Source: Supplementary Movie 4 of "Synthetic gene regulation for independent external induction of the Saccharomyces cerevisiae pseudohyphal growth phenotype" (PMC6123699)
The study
The authors build synthetic gene networks in Saccharomyces cerevisiae lab strains that put two regulators of pseudohyphal (filamentous) growth, PHD1(S92F) and FLO8, under external chemical control, and examine cell and colony form.

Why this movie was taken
It follows the haploid strain YGPTIMER (bud4 knockout background), carrying the T7-L18 genetic timer, in which LacI and TetR repress each other. PHD1(S92F), FLO8 and yEGFP are on TetR-repressed promoters; mCherry is on a LacI-repressed promoter. ATc blocks TetR. Cells were pre-treated with ATc for 24 h, washed to remove it, then grown in synthetic complete galactose medium in an ONIX microfluidic chamber at 30 °C. Single panel: brightfield (phase contrast, grey) merged with mCherry (red, reports activity of the LacI-repressed promoter). The yEGFP channel is not shown. One image every 10 min, about 22 h in total; no clock or scale bar is visible in the frames seen.

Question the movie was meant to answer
After the inducer is removed, what happens over time to the mCherry signal, and to cell shape, attachment, budding and colony layout?

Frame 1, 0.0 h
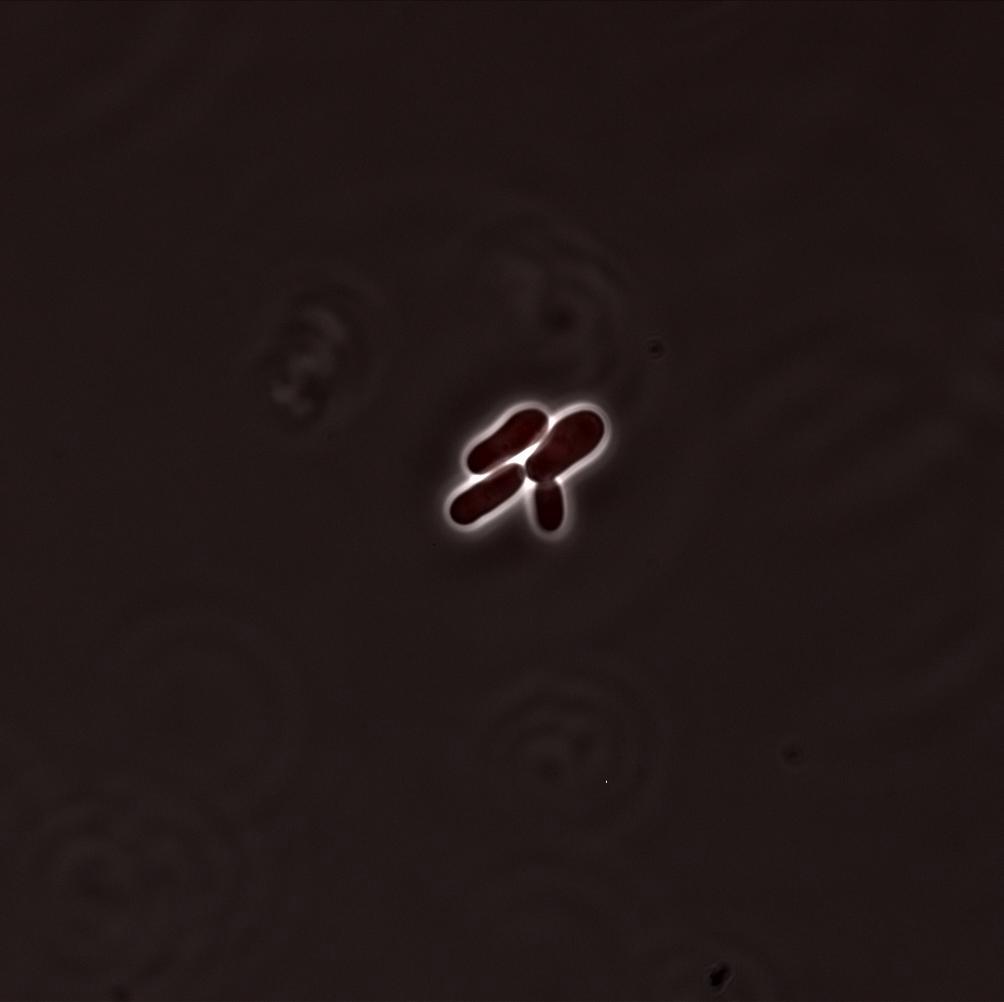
The cells are haploid budding yeast whose growth form is coupled to a two-way genetic switch. ATc blocks TetR, so during pre-treatment the TetR-repressed promoters should have been active, making PHD1(S92F), FLO8 and yEGFP, with LacI holding down the mCherry promoter. In other work, Phd1 and Flo8 promote filamentous growth, including elongation and, through targets such as FLO11, adhesion. Without Bud4, haploids lose axial budding and tend to bud from their poles, which suits chain formation.

The wash removes that support for the filamentous state. As residual ATc and LacI are diluted by growth or degraded, TetR should regain control, shut off the regulators and let mCherry rise. The movie tests how long that takes, and whether shape and attachment follow.

At the start, the cells still carry the filamentous form: all four are rods rather than the usual ovoids, and they lie in one tight cluster. The largest bears a narrower, shorter cell at one end, probably its bud or recent daughter, consistent with polar budding. The mCherry signal is only faint within the cells, as expected if LacI still represses its promoter. A single frame cannot separate true adhesion from incomplete mother–daughter separation or simple contact.

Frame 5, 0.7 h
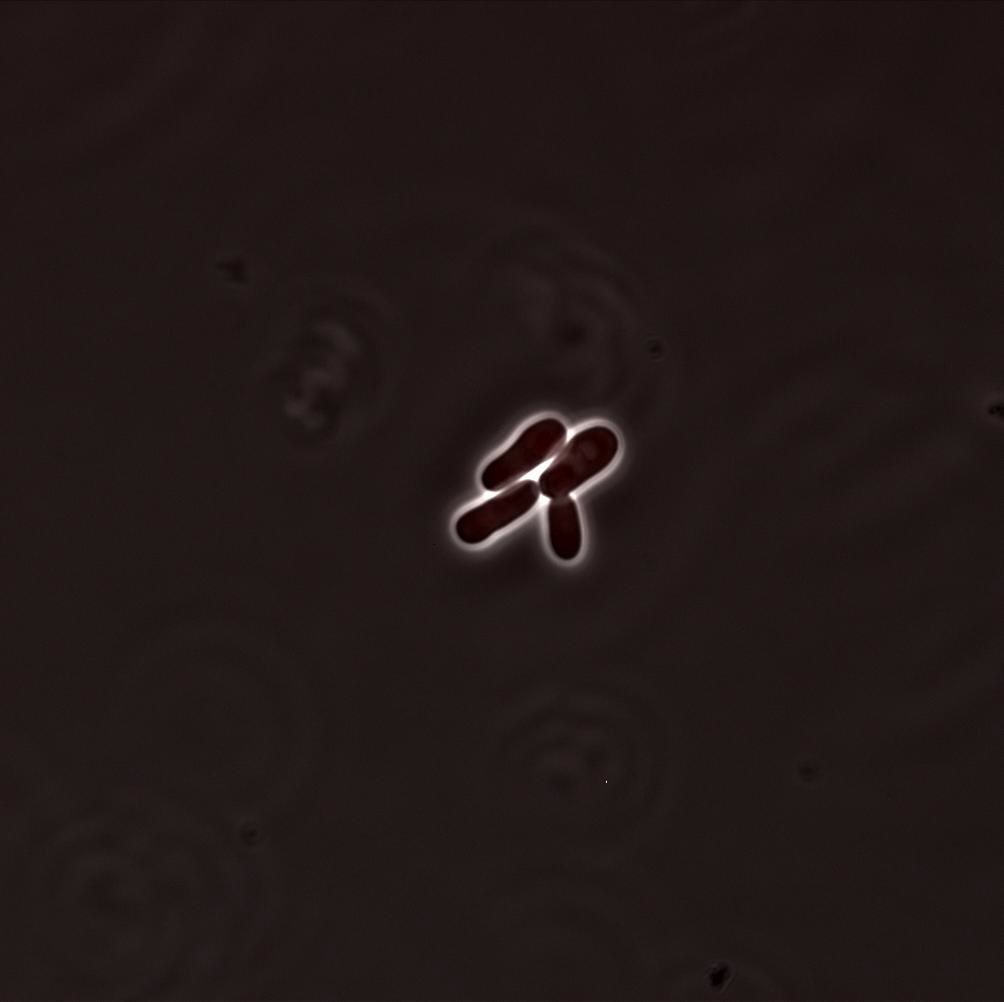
The cluster is growing, and most clearly in the small cell at the end of the largest one: it lengthens by roughly a quarter while widening little. The two neighbouring rods lengthen by less than a tenth or so and the large cell hardly at all, which favours the earlier reading of this pair as a mother and its still-growing bud. Such growth suggests secretion is still focused near the bud tip. In filamentous yeast generally, a prolonged apical phase makes long daughters, so Phd1 and Flo8 made before the wash, or their downstream products, may still be shaping this bud.

In the mother, pale rounded bodies become distinct, probably vacuoles enlarging or coming into focus. The mother keeps its rod shape.

No new bud appears and the four cells stay together. The mCherry signal remains faint, with no clear rise, so the switch has not visibly flipped after 40 minutes, as expected if LacI persists and mCherry must still be made and mature.

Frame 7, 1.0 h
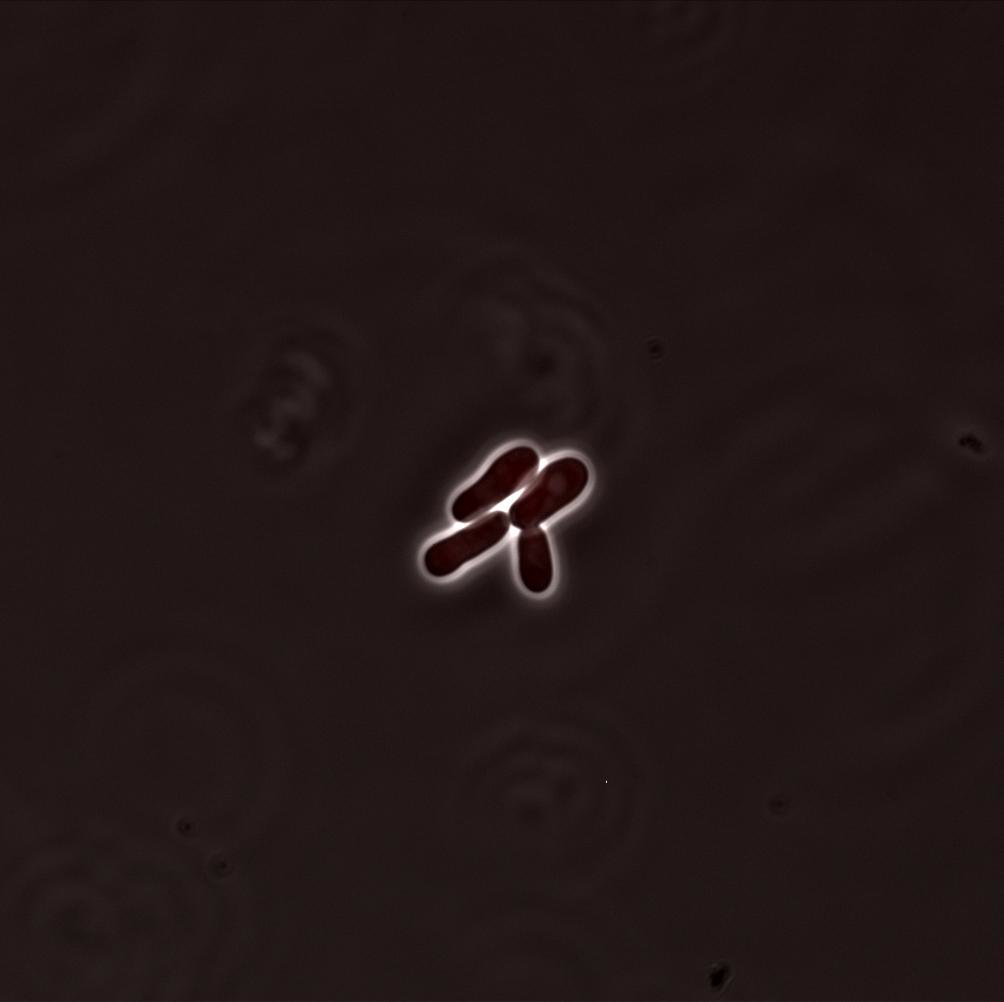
Growth slows selectively in the presumed bud. It gains only about 2% in length over these 20 minutes, far less than during its earlier extension, while the two neighbouring rods keep lengthening by 3–4%, about the pace they held before. Its mother stays the same size. The bud may be reaching the end of its apical phase, with the mother-bud pair moving toward nuclear division and septation. Neither step can be seen here. Slow growth on galactose or recovery from the wash fits less well, because it should have slowed the neighbouring rods too.

The four cells shift together with their out-of-focus surroundings, so this is field drift, not migration. Their arrangement is unchanged, but with so little growth pushing on the contacts, that says little about adhesion strength. One pale rounded body persists in the mother, which supports a vacuole.

The mCherry signal shows no sustained rise, so an hour into the movie the LacI-repressed promoter still appears largely off. The rod shape does not yet tell us whether Phd1 and Flo8 are falling, since existing walls keep their form.

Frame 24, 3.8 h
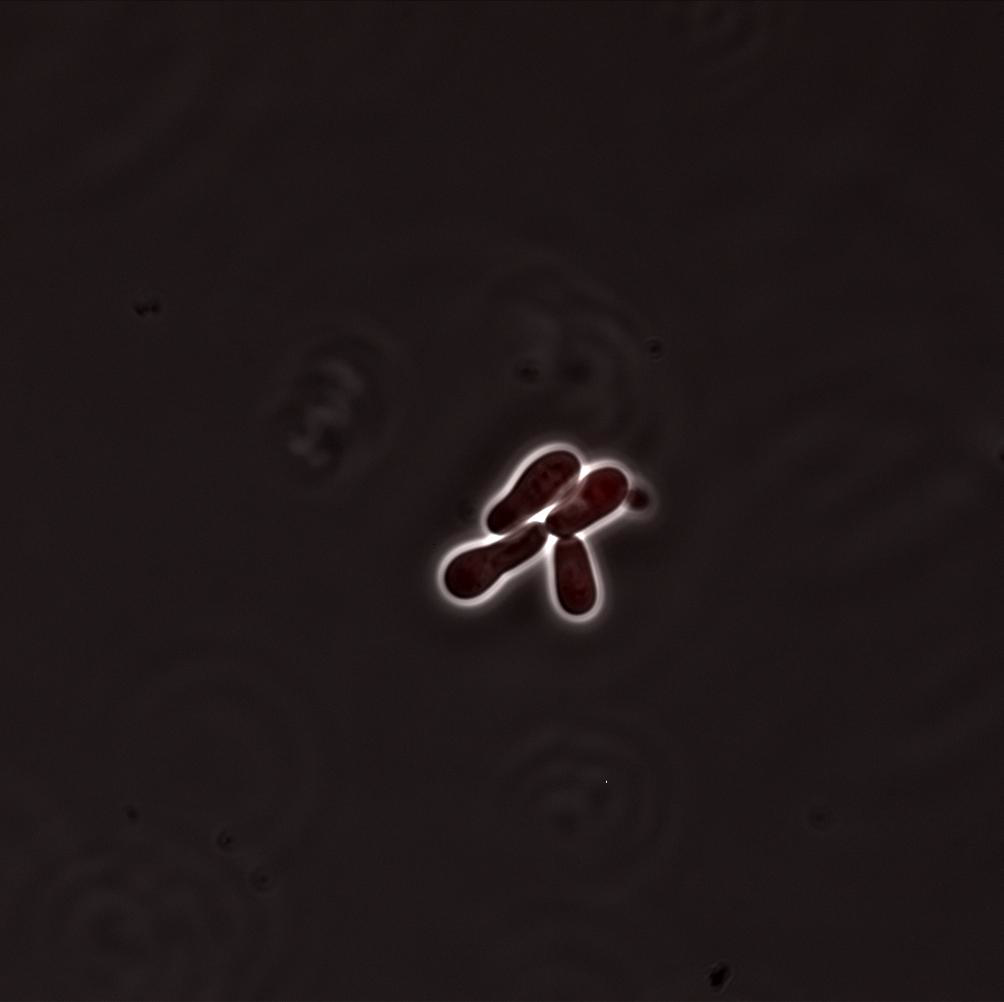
The mother has started another cycle: between 3.3 and 3.8 h a small, round, probable bud appears at the pole opposite her first daughter. This fits the bipolar budding expected without Bud4. Because yeast normally make one bud per cycle, she has probably finished nuclear division with that daughter, yet the pair stay joined end to end, suggesting incomplete septum release or adhesion.

The daughter's slowdown at 1 h did not mark the end of its growth, as it goes on to lengthen and widen. The lower neighbouring rod swells progressively at its outer end into a club, while its inner end stays narrow, and the upper rod thickens more mildly. Growth is probably becoming less tip-focused there, whether from fading Phd1 and Flo8 or ordinary unbudded growth; older wall keeps the rod shape.

mCherry nearly doubles in the mother's outer half by 3.8 h but not in her inner half, and it climbs by about two thirds in her first daughter, while the two neighbouring rods show no rise. This could be a first leak of the LacI-repressed promoter in one lineage, or cytoplasm filling the light path as vacuoles shift and the daughter thickens, so it needs confirmation.

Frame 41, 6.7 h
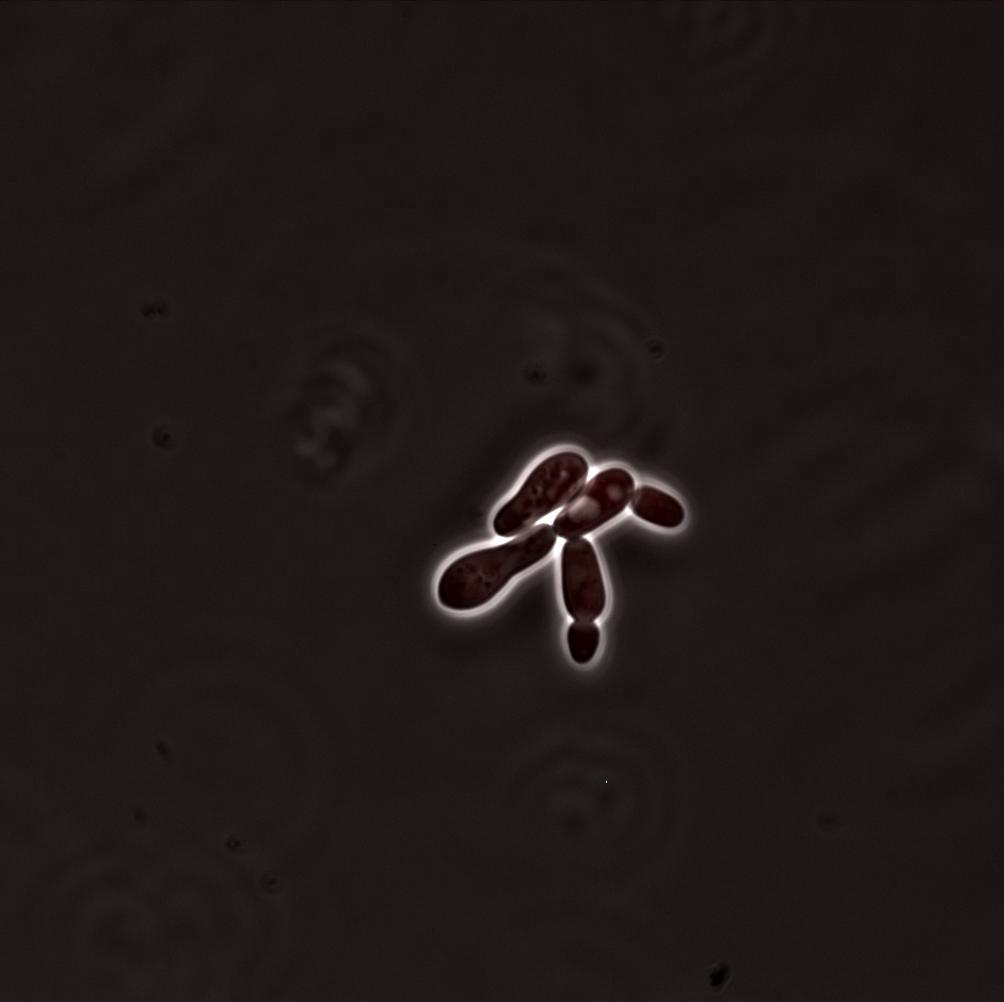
The mother and her first daughter are building a branched chain by budding from their free poles. The mother's presumed bud is confirmed: it grows fast until about 4.8 h, mostly in length, then slows and fills out into a short oval, so far stubbier than the first daughter. That may mean a briefer apical phase as Phd1 and Flo8 decline, but one bud cannot show it. Between 5.7 and 6.2 h the first daughter buds at the pole opposite her mother, and this bud enlarges quickly by 6.7 h. Distal budding with the cells still joined extends the chain, as expected without Bud4 and with poor separation.

The two neighbouring rods have not visibly budded; the lower one's club keeps widening, suggesting growth without bud initiation, perhaps a delayed or arrested cycle. Large pale bodies, probably vacuoles, expand in the mother.

Her earlier mCherry rise is not sustained, so it no longer supports LacI derepression; the switch still shows no clear flip.

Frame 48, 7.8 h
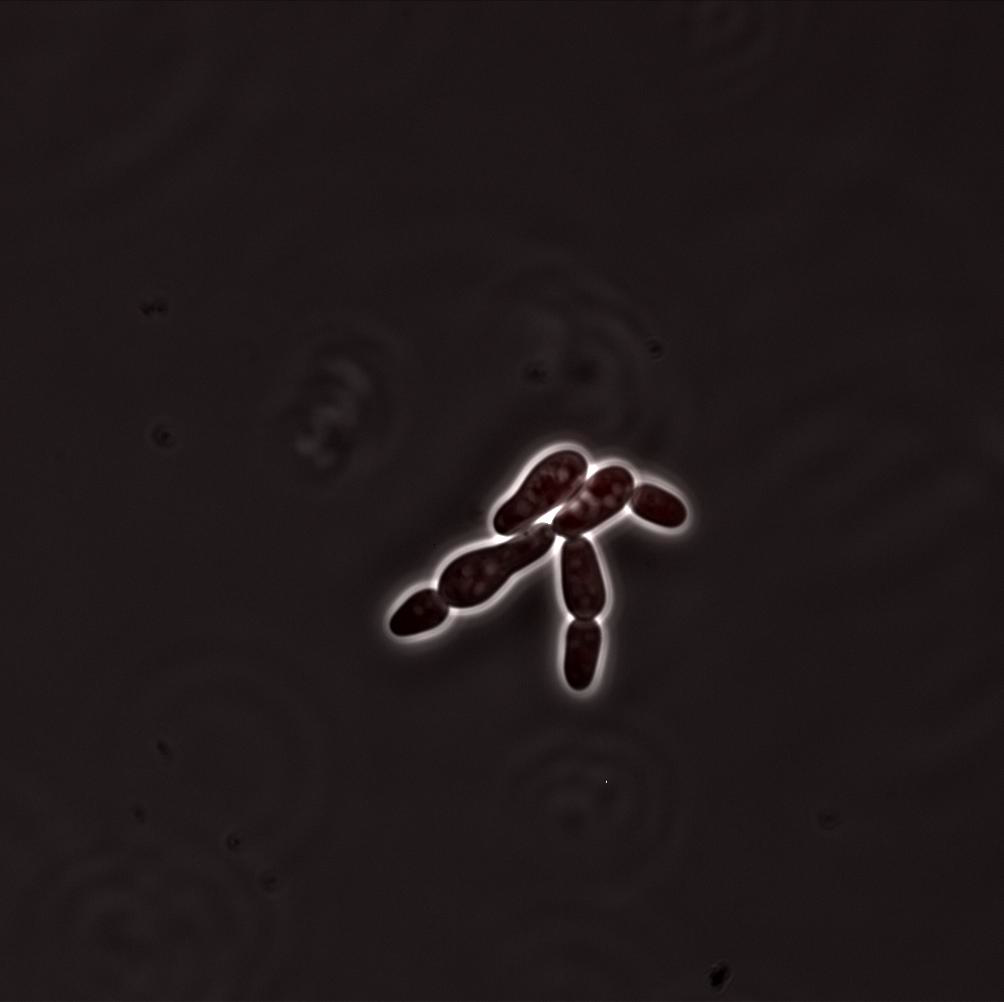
The lower rod has now committed to a cycle: a bud emerges from the outer end of its club at about 6.8 h, ruling out the lasting arrest I had considered. Its long swelling was probably an extended unbudded G1. Once the bud appears, the club stops widening, as expected when Cdc42-directed secretion is redirected into the bud. The bud is nearly round at 7.3 h, then becomes longer than wide with a tapered tip by 7.8 h, so apical growth is still strong.

The first daughter's bud lengthens fast until about 7.3 h, with little widening, then slows. It remains joined, extending the chain. The mother's second daughter and the upper rod do not visibly bud.

In the mother, the large pale vacuole-like body gives way to several smaller ones. This may be vacuole fission, which in other work responds to the cell cycle or stress, though focus could contribute.

mCherry stays faint, including in the new buds, so the LacI-repressed promoter still shows no clear switch-on.

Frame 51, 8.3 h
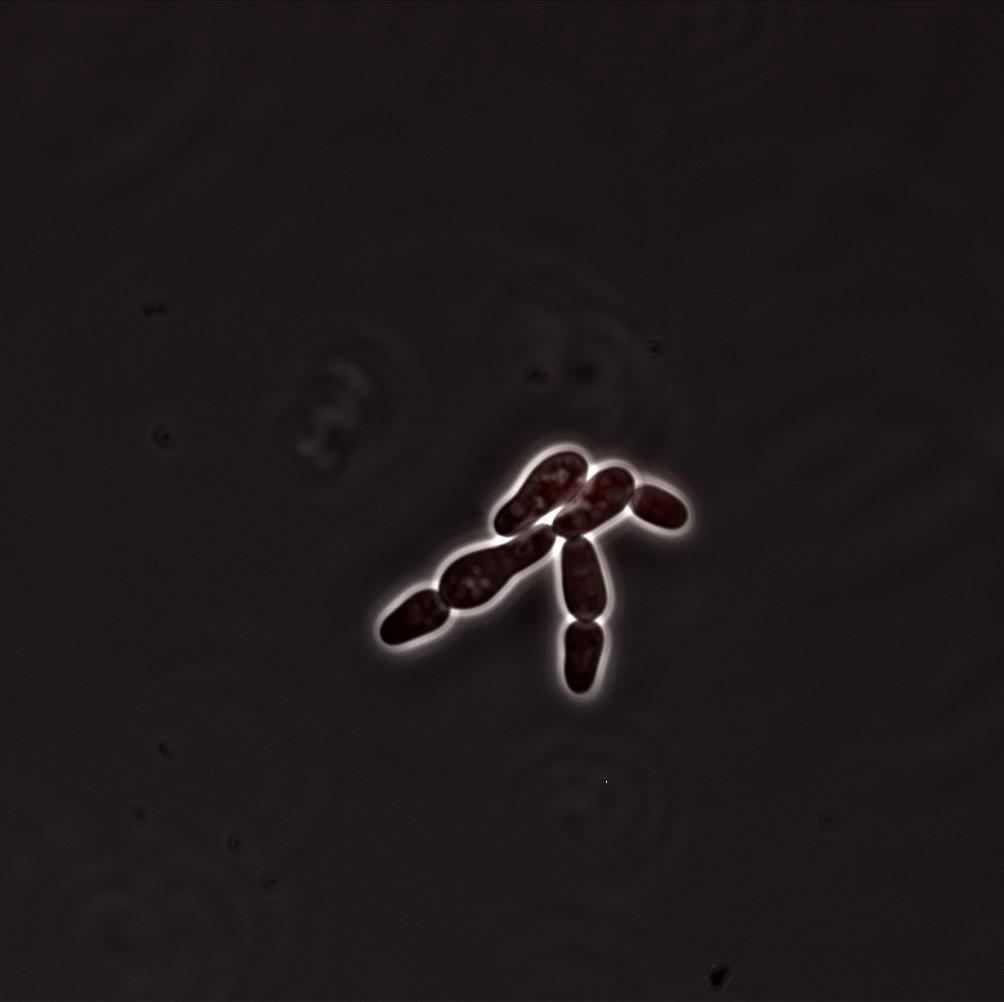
The lower rod's bud is still the main site of growth, so its secretion probably remains biased toward the tip. It lengthens by about a fifth in half an hour while widening by only about 5%, and keeps a tapered end. Most of that gain comes by 8.2 h, and the next 10 minutes add little. This could be the start of a switch from apical to more even growth, but one short interval cannot establish it. The parent's club holds its size, which fits growth material still going to the bud.

The first daughter's bud barely lengthens, supporting the slowdown seen earlier, and no new bud appears. The joined cells keep their branched layout.

The mother's pale bodies become less distinct, consistent with continued vacuole remodelling or a focus change. mCherry stays low in every cell, including the mother's second daughter, so LacI still appears to hold its promoter down.

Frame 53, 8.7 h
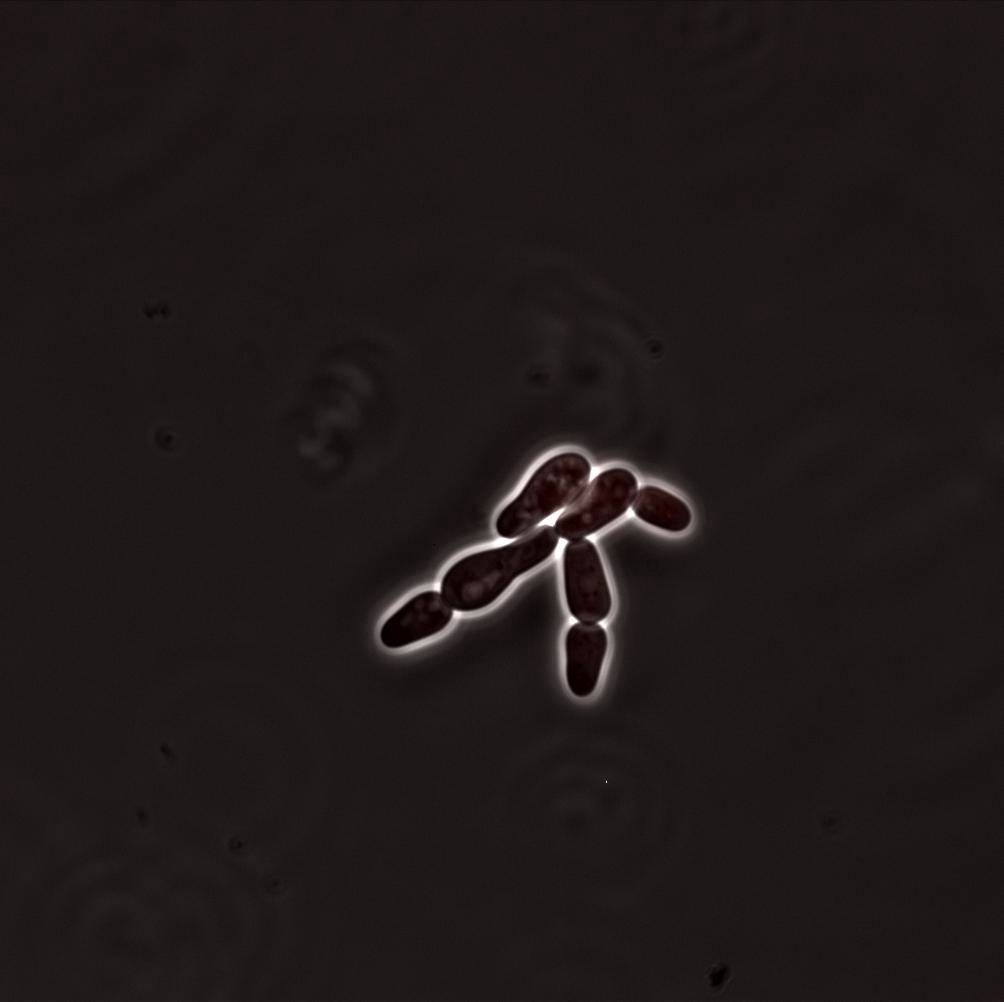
The lower rod's bud now grows only slightly, which strengthens the case that its fast, tip-directed phase is ending. It keeps its tapered, elongated form without a clear gain in width, so a switch to even growth is still unproven.

The clearest changes are inside this pair. In the parent's club, a cluster of small pale bodies gives way to one larger body by 8.5 h, which persists at 8.7 h, while several small pale bodies become distinct in the bud. These are probably vacuoles: the parent's may be fusing, and the bud may be filling its own compartment after inheriting vesicles from the parent, which in other work Myo2 carries along actin. No transfer across the neck is visible, and a focus change could produce part of this.

No new bud appears and the cells stay joined. mCherry stays low throughout, so LacI derepression still lacks support.

